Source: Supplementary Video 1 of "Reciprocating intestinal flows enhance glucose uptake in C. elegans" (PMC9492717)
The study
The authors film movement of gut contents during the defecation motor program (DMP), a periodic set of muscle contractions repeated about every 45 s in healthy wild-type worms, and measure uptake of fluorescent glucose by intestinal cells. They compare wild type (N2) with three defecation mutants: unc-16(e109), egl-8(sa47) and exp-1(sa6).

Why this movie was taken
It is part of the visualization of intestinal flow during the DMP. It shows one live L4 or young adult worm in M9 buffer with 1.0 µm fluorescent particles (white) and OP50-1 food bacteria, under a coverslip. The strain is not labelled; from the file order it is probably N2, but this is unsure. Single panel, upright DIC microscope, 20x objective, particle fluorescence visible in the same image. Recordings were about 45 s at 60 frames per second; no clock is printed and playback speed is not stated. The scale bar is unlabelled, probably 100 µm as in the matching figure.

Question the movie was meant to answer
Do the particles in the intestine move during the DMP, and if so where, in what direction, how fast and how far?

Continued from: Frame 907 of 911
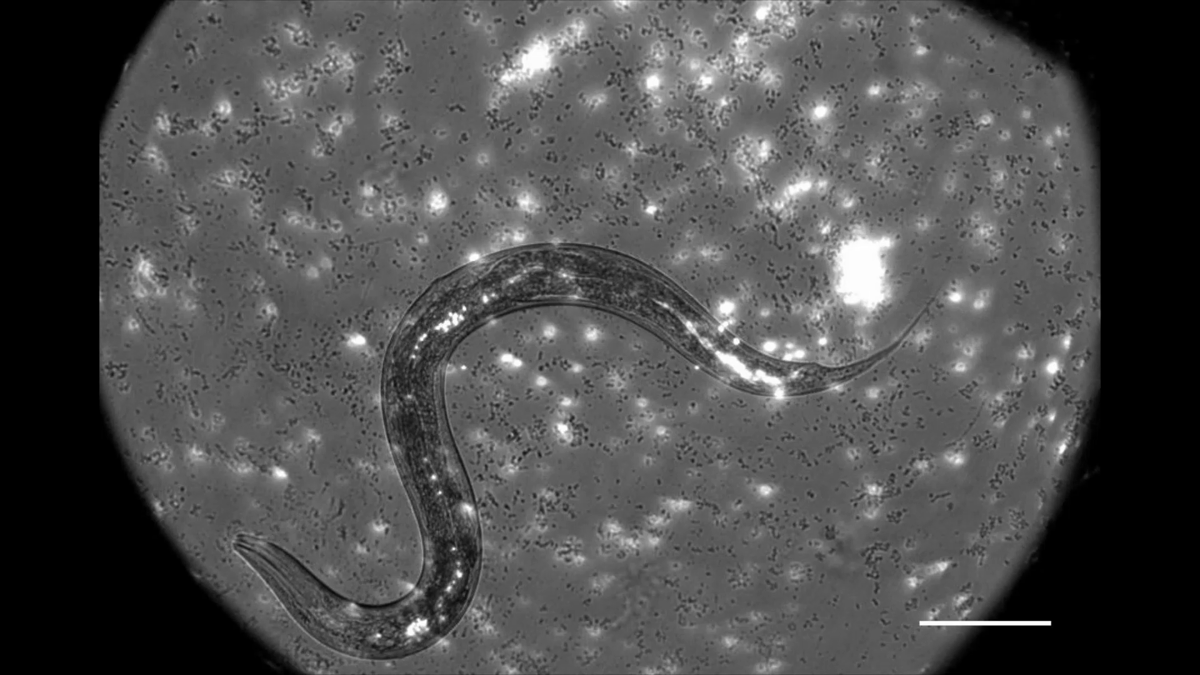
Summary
The worm's gut is a nearly muscle-free epithelial tube whose contents are moved by pharyngeal pumping and by muscles outside it. At frame 1, beads fill a dense anterior mass, a thin midbody file and a posterior column. Almost at once, and until about frame 200, the gut drives its contents headward. The posterior column empties forward and midbody beads pack behind the anterior mass, which barely yields. Posterior body-wall contraction is the expected pump, but the body shortens only about 2% while the tail is in view. The flow then reverses, surges near 300 to 335, creeps, and surges again near 380 to 430, leaving the posterior intestine reloaded.

From about 490 to 600, midbody beads run headward again by up to about 80 µm while the posterior store stays put, then slide back by 660. At about 721 to 727 that store leaves abruptly as a bolus, and midbody contents rush into the space. From other work, enteric muscles driven by AVL and DVB would open the anus. By 907 new contents have replaced it. No clock is shown, so real durations are unknown.

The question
The movie answers this partly. The beads clearly move within the lumen, and much farther than the worm crawls. Posterior and midbody contents first move headward (to about frame 200), then tailward in pulses (about 205 to 490). The anterior mass largely stays put. If the bar is 100 µm, the rear of the posterior column travels roughly 260 to 280 µm headward and about as far back, measured along the body from the pharynx. It moves about 2 µm per frame headward at its steadiest and nearly 3 µm per frame in the main return surge. Absolute speed cannot be given because the playback rate is unstated and each picture is held for three frames. Blur and the tail leaving view prevent each flow from being assigned to a contraction. Expulsion is clear, but it is one event in one worm.

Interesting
1. The anterior mass resists the first flows, shrinking only slowly until the expulsion, when it loosens. The anterior lumen may be a sheltered compartment that retains food longer for digestion. Retention is well supported; its purpose is a guess, and beads may simply clump. Test with dilute beads of several sizes, or soluble dye, tracking residence time.

2. The tailward flow comes in pulses (about 300 to 335, 380 to 430 and 465 to 485) separated by slower stretches. Passive recoil should only decay, so another force must be added. Voiding is not the cause of the last two, since the tail is in view without a plume, and in the companion exp-1(sa6) movie contents also run headward and then tailward. Anterior muscle, pharyngeal pumping or head bending remain candidates. Confidence in the pulses is high, in any cause low. Test by filming at known speed with muscle calcium reporters and pumping counts, in wild type and mutants lacking anterior contraction.

3. Expulsion comes long after the first back-and-forth flow, with no headward push just before it. Mixing and voiding may be separable, or the first cycle may have skipped expulsion: no bolus lies on the ground the anus occupied while out of view. Confidence is moderate for the absence of a compact bolus, low for the explanation, since this is one worm. Test by scoring many cycles with the tail always in view, with intestinal and DVB calcium imaging.

